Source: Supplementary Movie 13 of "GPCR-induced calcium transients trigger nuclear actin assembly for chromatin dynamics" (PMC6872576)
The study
The authors image actin in the nuclei of living mouse NIH3T3 fibroblasts, stimulate the cells with receptor ligands or calcium-raising drugs, and test the role of the formin INF2, an actin regulator previously linked to calcium signalling.

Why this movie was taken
It is one condition of a silencing and rescue set. Cells stably express nAC-GFP (gray), a nuclear-targeted anti-actin nanobody. They were transfected with AC-mCherry-NES (red), a cytoplasmic actin probe, plus BFP alone (the control for BFP-INF2) and AlexaFluor 647-labelled siRNA against the INF2 3'-UTR. The stimulus is the calcium ionophore A23187 (750 nM in the methods), inferred from the set's order; in companion movies it is added at time zero. Left panel: gray channel; right panel: gray and red merged. The BFP and siRNA channels do not appear in the frames seen. Confocal; clock 00:00 to 03:20, 41 frames, so about 5 s apart. The bar length is not given here (20 µm in similar movies).

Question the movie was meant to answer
In cells given INF2 siRNA, does the nuclear actin signal change after ionophore, and if so, when and in which cells?

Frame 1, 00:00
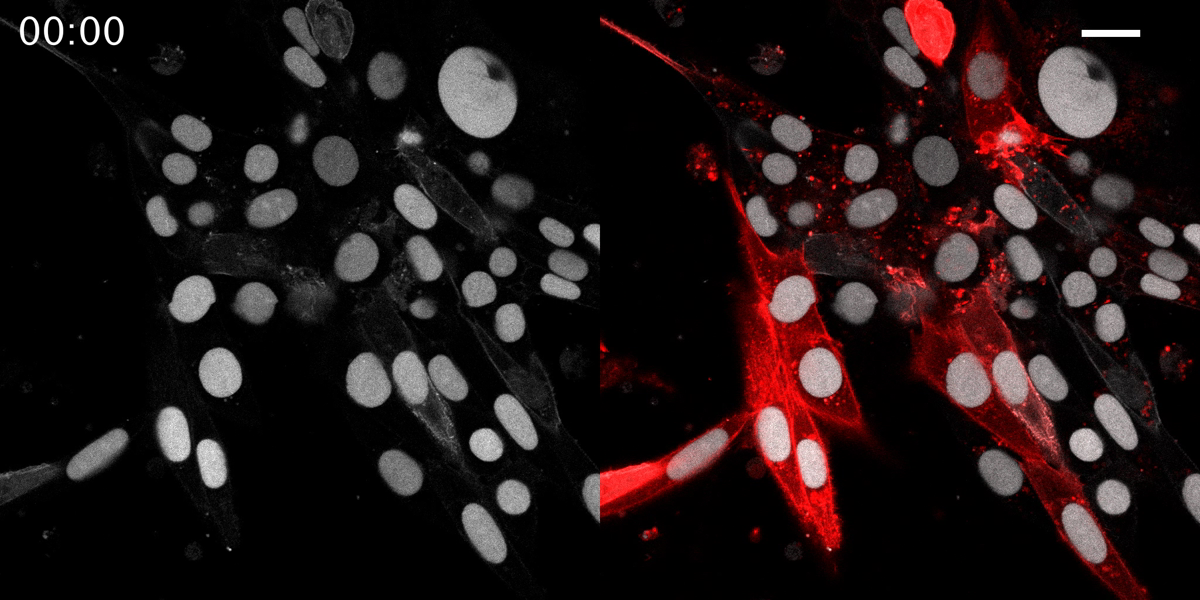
These mouse fibroblasts keep actin in two compartments separated by the nuclear envelope. The nanobody nAC-GFP reports actin inside the nucleus, and AC-mCherry-NES reports it in the cytoplasm of the cells that took up the plasmid. Most nuclear actin is normally monomeric or in short, dynamic polymers. From other work, a rise in calcium relieves inhibition of the formin INF2, which sits on the endoplasmic reticulum and can drive a brief burst of actin assembly around and, reportedly, inside the nucleus. A23187 raises calcium without any receptor, so silencing INF2 tests whether the formin is needed downstream of calcium.

The nuclei look at rest: nAC-GFP fills them almost evenly, with no clear filaments or bright rim, as expected for a probe that is mostly diffuse or bound to monomers. Differences in brightness between nuclei probably reflect expression level and focal depth. In a few elongated cells the nanobody instead lies weakly in the cytoplasm and along the cell edge, so its nuclear confinement is incomplete. AC-mCherry-NES marks stress fibres and cell borders in a minority of spread cells, while scattered puncta elsewhere may be debris or vesicles. Since the siRNA and BFP are not shown, silencing cannot be assigned cell by cell.

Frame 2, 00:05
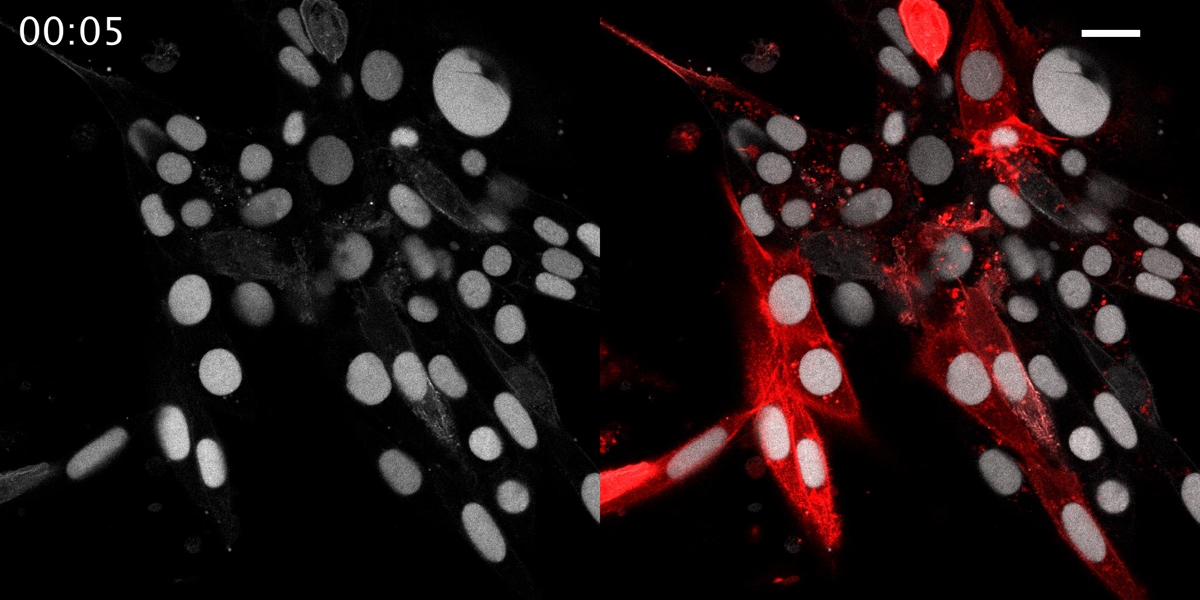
The nuclei show no actin response yet: nAC-GFP stays nearly even inside them, without filaments or a bright rim, and AC-mCherry-NES shows no new perinuclear actin ring in the labelled cells. If the ionophore went in at time zero, calcium may only just be rising. In other work the INF2-driven burst develops over tens of seconds, so this early silence cannot yet be credited to the siRNA.

What did change is the plane being sampled. A dim nAC-GFP crescent around a dark oval near the upper-left cell border brightens while several nuclei on the right blur, stress fibres look less distinct in the spread cells, and the dark notch in the very large nAC-GFP body near the top widens, all without local remodelling that would suggest actin disassembly. The small nubs on two neighbouring nuclei at 00:00 are gone; they lay at the same scan level and only the nuclei above it shifted, all by the same amount, so they were probably a jolt during scanning, perhaps from drug addition, not nuclear blebs that retracted.

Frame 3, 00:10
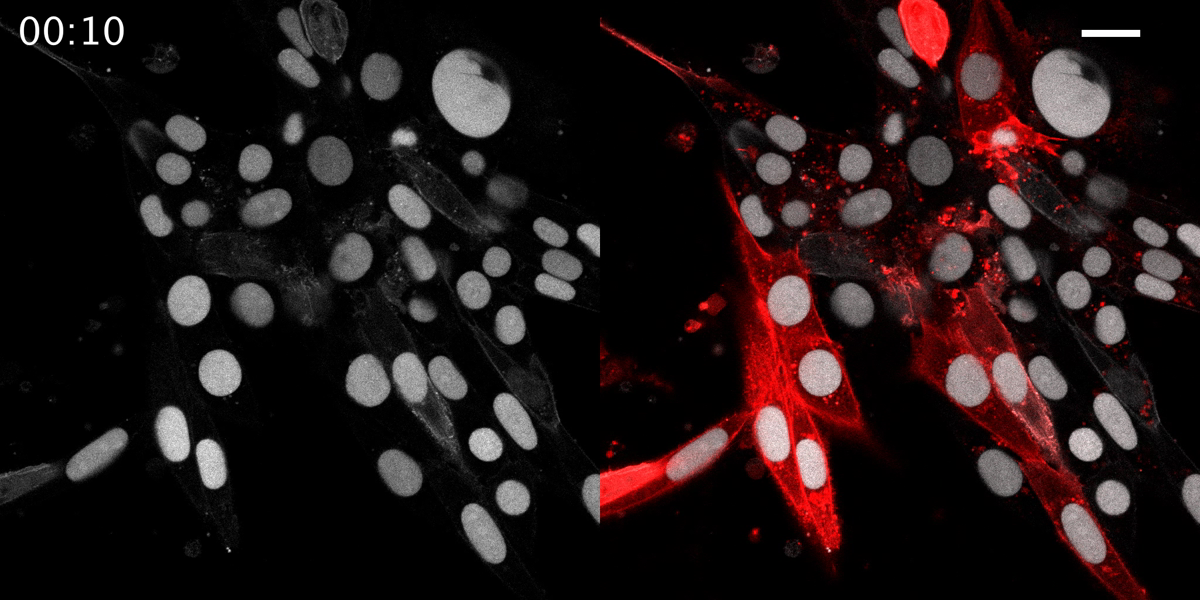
The nuclei still show no actin assembly ten seconds in: nAC-GFP remains smooth from centre to edge, with no filaments or rim. The cytoplasm agrees, since AC-mCherry-NES forms no ring around the nuclei of the labelled cells. In other cells, calcium-activated INF2 briefly builds actin on the endoplasmic reticulum around the nucleus, at the expense of cortical actin (PMC5140269). Neither half of that shift is visible, but it is too early to tell a blocked response from one not yet begun.

Stress fibres and fine edge protrusions look crisper in the spread cells on the left, but this is probably the focal plane settling back rather than new polymer: blurred nuclei in the centre-right sharpen at the same time, the notch in the large body narrows again, and the crescent near the upper-left border dims. That reversal supports the earlier reading of a brief disturbance. The fragments newly beside the left-hand cells carry both probes faintly and are probably drifting debris, not protrusions.

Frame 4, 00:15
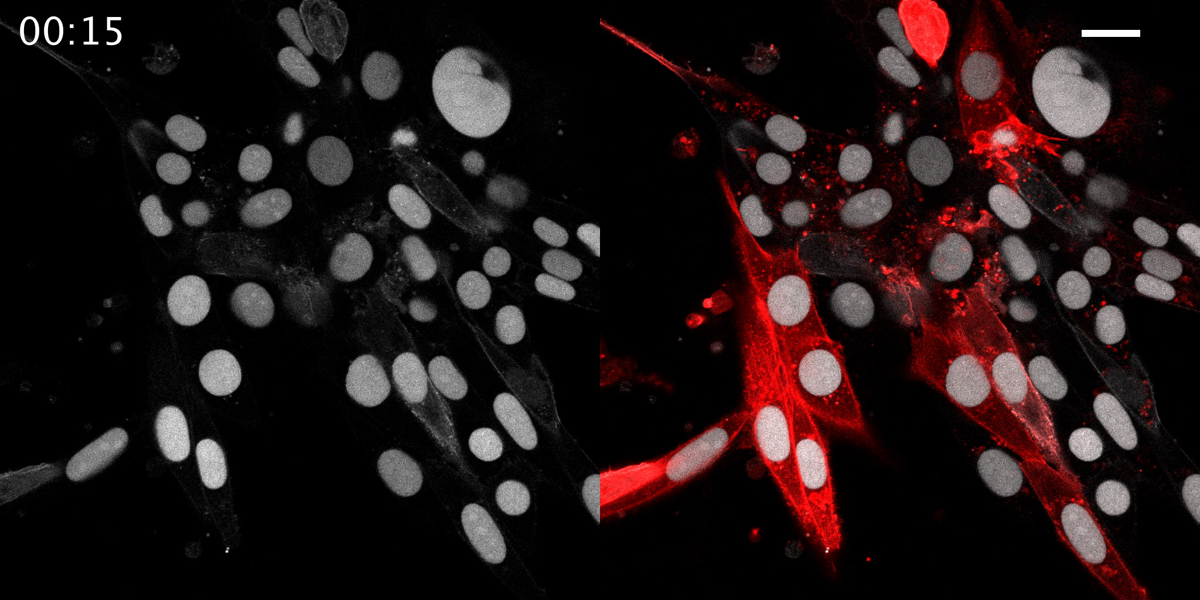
Fifteen seconds in, the nuclei still show no actin assembly. nAC-GFP stays diffuse, without filaments or a rim, and the few brighter spots in one oval nucleus above the spread cells were already present at 00:10, so they are not a response. AC-mCherry-NES likewise forms no perinuclear ring, and stress fibres and cortical edges keep their arrangement. In the set's control-siRNA movie the first nuclei begin to gain a bright rim at about this time, so the comparison is only now becoming useful. Intact stress fibres do not show that calcium has stayed low, because no calcium reporter is present.

The very large body near the top right is also not responding. Its dark notch is returning to the shape it had at 00:00, while its outline stays in place, so the change is probably the plane settling after the early jolt rather than movement inside the cell. It fills evenly with nAC-GFP, so it could be a giant, folded nucleus or a rounded cell.

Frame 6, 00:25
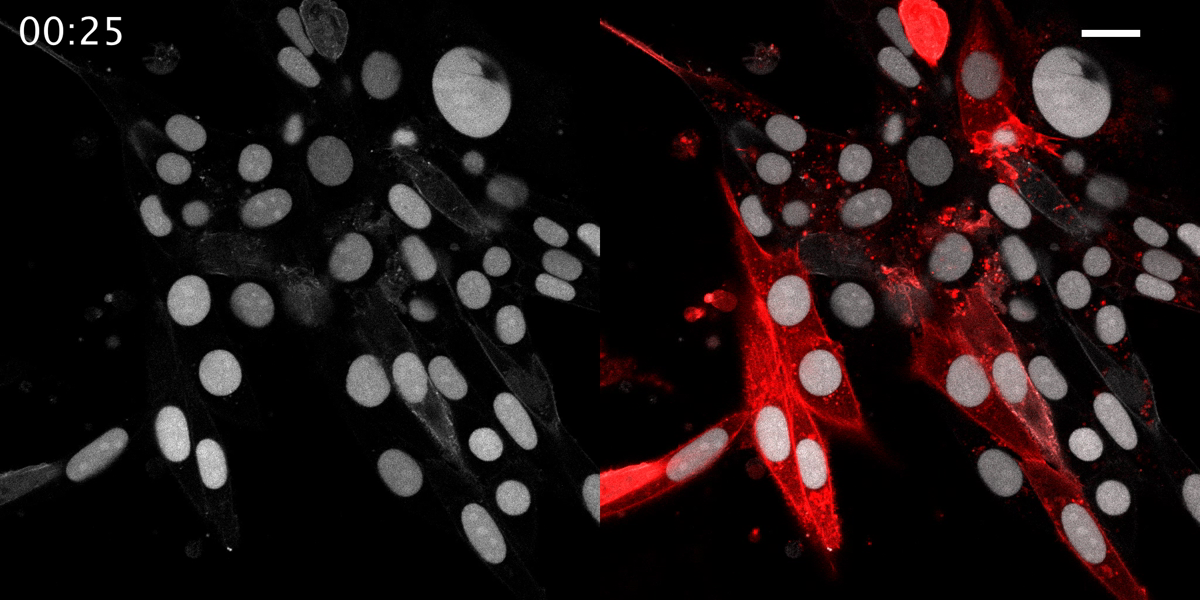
The nuclei remain at rest 25 seconds in: nAC-GFP is still diffuse, with no filament network or bright rim in any nucleus in focus. A few pale spots show slightly better in some oval nuclei, including the elongated one at lower left. They are small, fixed in place and partly visible earlier, so they more likely reflect uneven probe distribution seen at a slightly different focus than actin polymerising.

The cytoplasm agrees: the AC-mCherry-NES cells keep their stress fibres and edges and build no perinuclear ring. In the set's control-siRNA movie, several nuclei already hold filaments and bright rims at this time, so the continued quiet is starting to be informative. It fits loss of INF2, but a late calcium rise would look the same, and this movie has no calcium reporter.

The dark notch in the large body has settled back to about its 00:00 shape, which supports a brief focal disturbance rather than a cell in motion.

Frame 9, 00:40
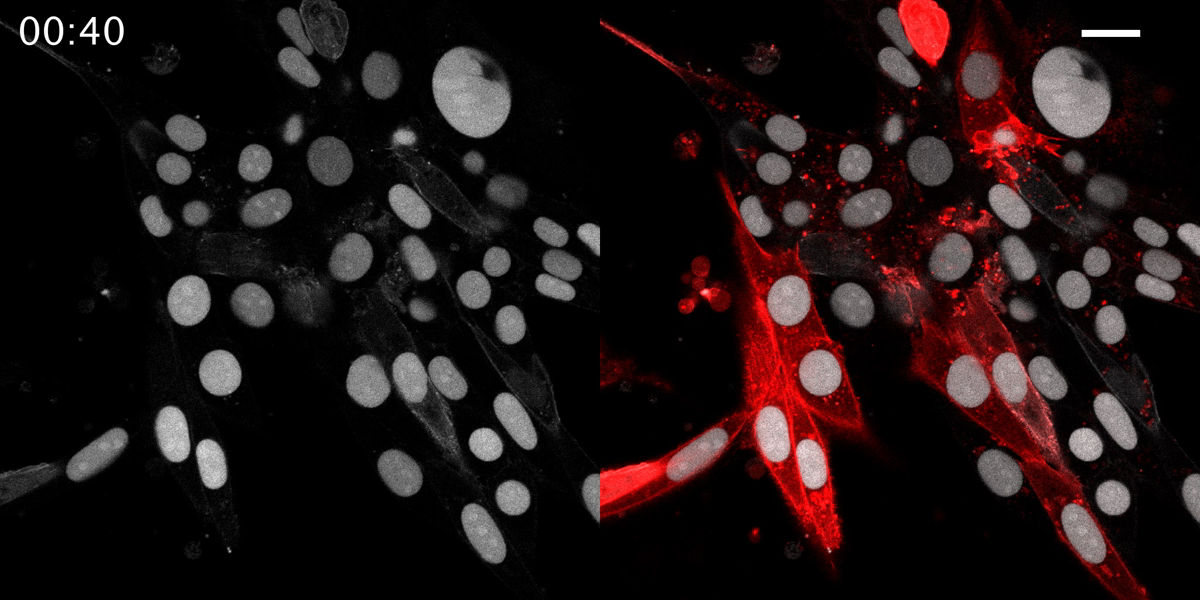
Forty seconds in, the nuclei still build no detectable actin. nAC-GFP stays diffuse from centre to envelope in both brightly and weakly expressing nuclei, and the pale spots in some oval nuclei hold their positions rather than lengthening or joining into filaments. Most nuclei have dimmed by roughly 5-7% since 00:10 without changing size; control and rescue nuclei dim similarly, so this is probably bleaching, photoswitching or focus rather than actin. The cytoplasm is equally quiet: cells with AC-mCherry-NES keep their stress fibres and fine edge protrusions and gain no perinuclear ring. In the set's control-siRNA movie many nuclei are filled with filaments or rimmed by now, so this silence fits a blocked INF2 step better than it did at 00:25. A weak or delayed calcium rise in this dish still cannot be excluded without a calcium reporter.

The fragments beside the left-hand cells keep moving: extra rounded bodies join the cluster at 00:35, and one spot within it carries strong nAC-GFP. They hold both probes, so they are probably remnants of a dead transfected cell turning into focus, not a response of the attached cells.

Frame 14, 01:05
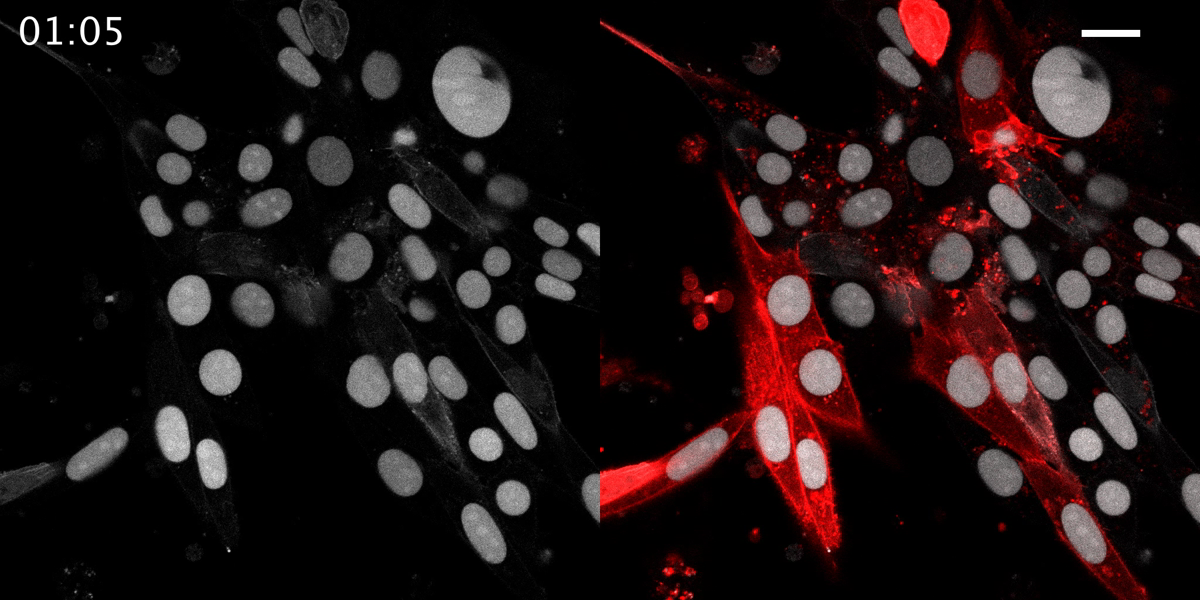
The nuclei pass the one-minute mark without assembling detectable actin. nAC-GFP stays diffuse in every nucleus in focus, with no filaments or bright rim, and the pale spots in the oval nuclei stay fixed. The early dimming has levelled off. AC-mCherry-NES still forms no perinuclear ring, and the spread cells on the left keep the same fine texture, fibres and borders, so there is no sign of cytoplasmic remodelling either.

This matters more than the earlier silence because in responsive cells the calcium-driven burst starts within seconds and peaks within about a minute (PMC5140269), and the set's control-siRNA nuclei are near their peak between about 00:30 and 01:05. Over that same window more than half of the measurable control nuclei become clearly more textured, while none does here. A merely slow start is now less likely, and loss of INF2 between calcium and actin assembly fits better. Failure of the ionophore to raise calcium remains possible without a calcium reporter.

The labelled cluster that appears near the lower-left border at 01:00 is probably drifting cell remnants.

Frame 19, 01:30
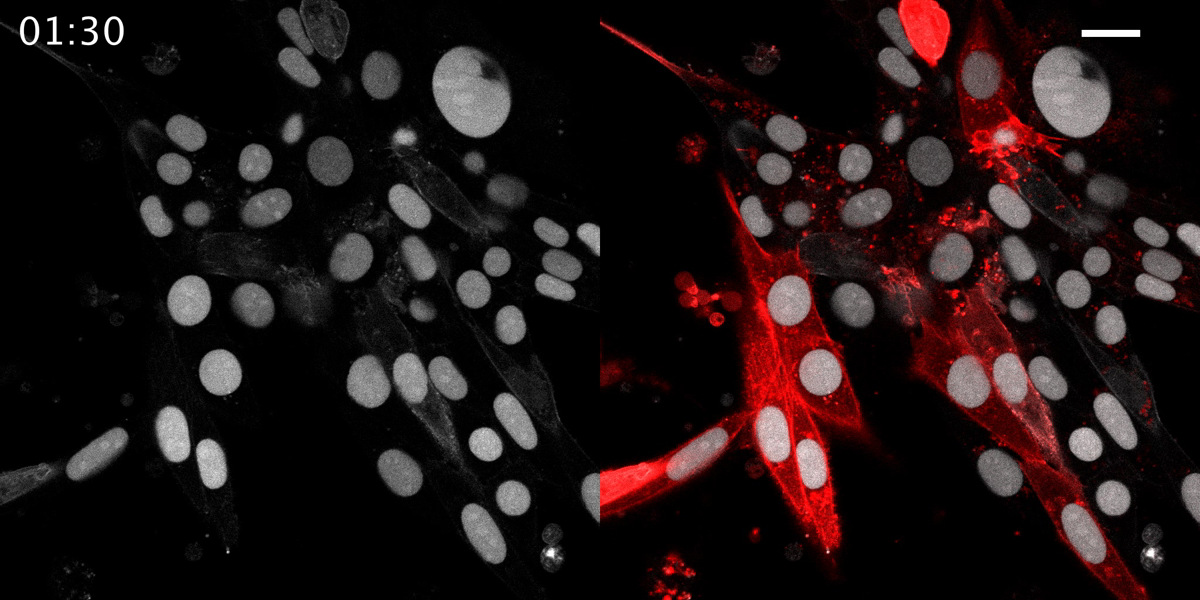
The nuclei stay unresponsive through 90 seconds: nAC-GFP remains diffuse in every nucleus in focus, with no filaments or rim, and the pale spots neither grow nor join. AC-mCherry-NES forms no perinuclear ring, and stress fibres, cytoplasmic texture and cell edges hold their places. In responsive fibroblasts the burst lasts tens of seconds or longer, so sampling every 5 seconds should have caught it.

The uniformity adds something. If silencing were patchy, cells that kept INF2 should stand out as responders, yet none do. Either the siRNA reached nearly all these cells, which is plausible because siRNA usually enters more cells than a plasmid does, or calcium did not rise enough anywhere. The movie alone cannot separate these.

A bright, speckled body carrying nAC-GFP comes into view beside the lower-right nuclei, as a faint smear at 01:05 and sharply from 01:10, with a fainter round one joining it. It arrives separate from any nucleus, so it is probably a settling dead-cell remnant rather than nuclear actin assembly.

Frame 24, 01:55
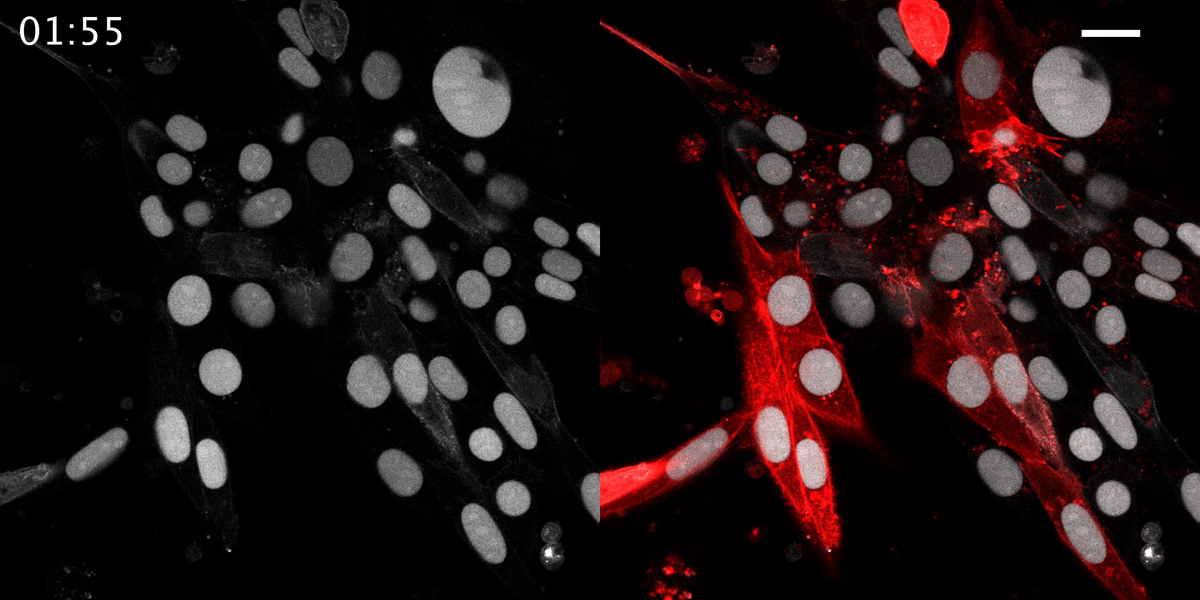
The nuclei and cytoplasm did not visibly change between 01:30 and 01:55. nAC-GFP stays diffuse in every nucleus in focus, with no filaments or bright rim, and AC-mCherry-NES still forms no perinuclear ring. The left-hand spread cells keep the same stress fibres, edges and mottled tip.

In responsive fibroblasts, the cytoplasmic part of the calcium-driven burst is usually past its peak and fading by about two minutes. A normally timed response should therefore have been seen already, and the remaining frames mainly test for a late one. The nuclei also keep their size and outline, and the attached cells neither round up nor retract, so there is no sign that gross ionophore damage is masking a response. This still fits loss of INF2 downstream of calcium, but healthy-looking cells do not prove that calcium rose, so the matching control and the rescue remain essential.

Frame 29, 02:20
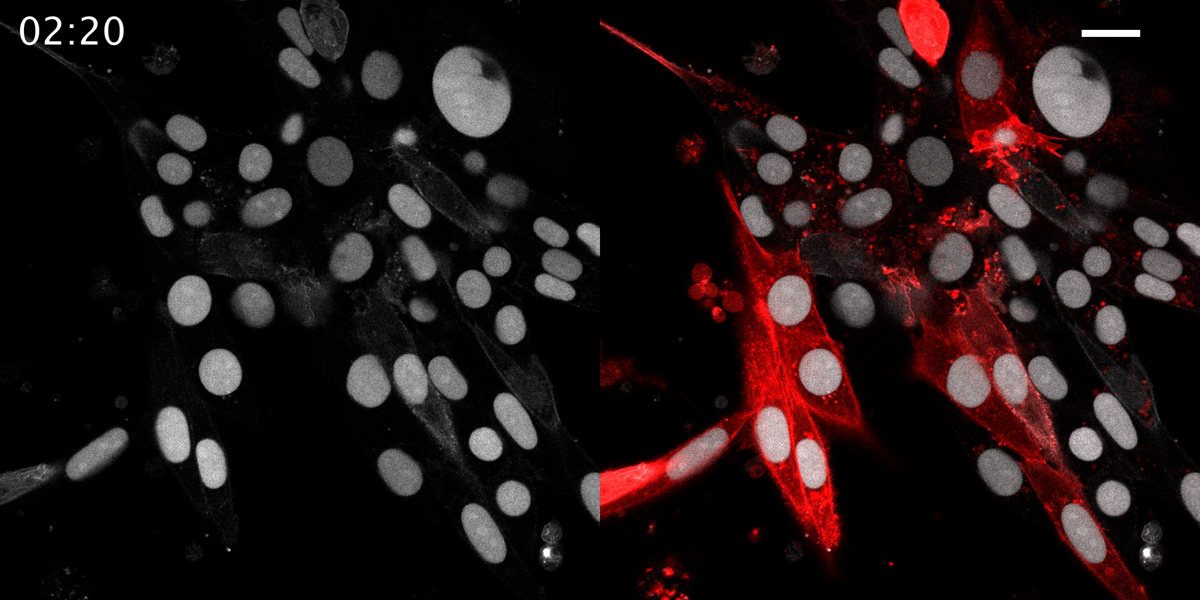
The nuclei still build no detectable actin by 02:20. nAC-GFP stays diffuse in every nucleus in focus, without filaments or a bright rim, and AC-mCherry-NES shows no continuous perinuclear ring. Any late nuclear response would now have to begin well after the usual burst, so this extends the evidence for a missing INF2 step without showing that calcium rose.

The cytoplasm is just as steady. In the left-hand spread cells the fine speckling between the long stress fibres is no stronger than in the first minute, and the few bright dots beside one nucleus, probably vesicles, have been there since early in the movie. The pale spots in an oval nucleus above these cells also keep their place and contrast. There is therefore no sign of slow, INF2-independent remodelling in either compartment.

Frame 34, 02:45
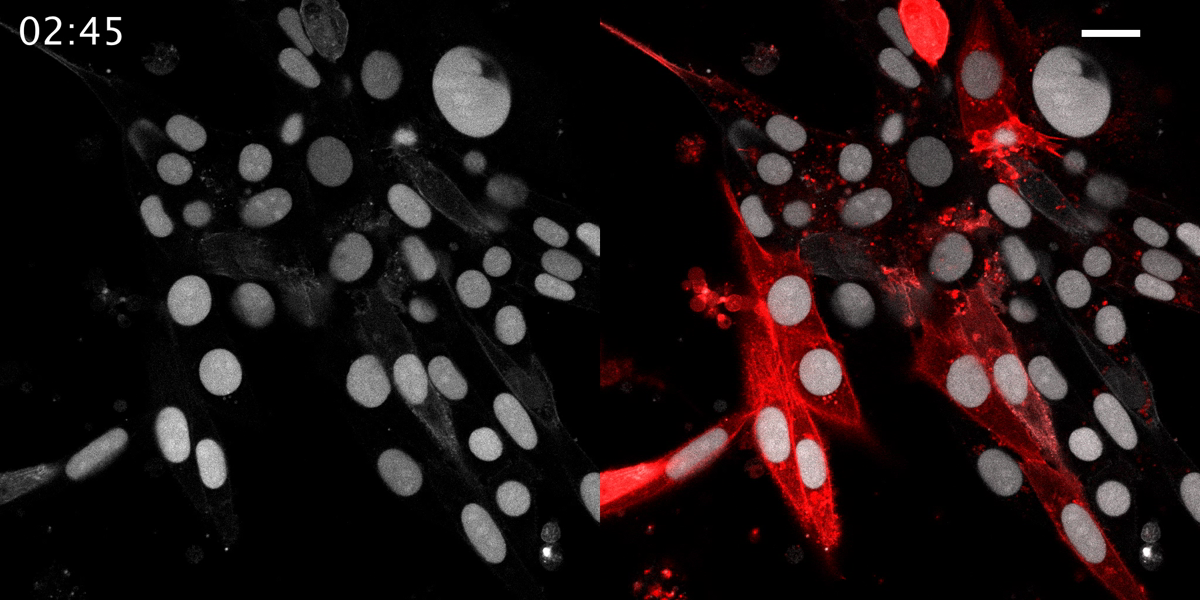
The nuclei remain without detectable actin assembly to 02:45. nAC-GFP is diffuse in every nucleus in focus, with no filaments or rim, and the small pale spots in the oval nuclei stay in place. AC-mCherry-NES still builds no perinuclear ring. This adds little to the evidence beyond making a late response less likely; it still fits loss of INF2 downstream of calcium, if calcium rose.

The left-hand spread cells keep their fine texture, stress fibres and borders. One local change emerges at 02:35–02:45: a small loop of AC-mCherry-NES forms at the edge of the thick bundle beside the upper nucleus. It is much smaller than the nucleus and does not surround it, so it is not a perinuclear ring; a membrane fold, a vesicle or a fragment lying on the cell are all possible.

The clearest change is outside the attached cells. The rounded fragments beside the left-hand cells rearrange at 02:35–02:45, their nAC-GFP signal, dim for the past minute, brightens again, and a faint round body now reaches the cell margin. Carrying both probes, they are probably remnants of a dead transfected cell, turning or shifting through focus.

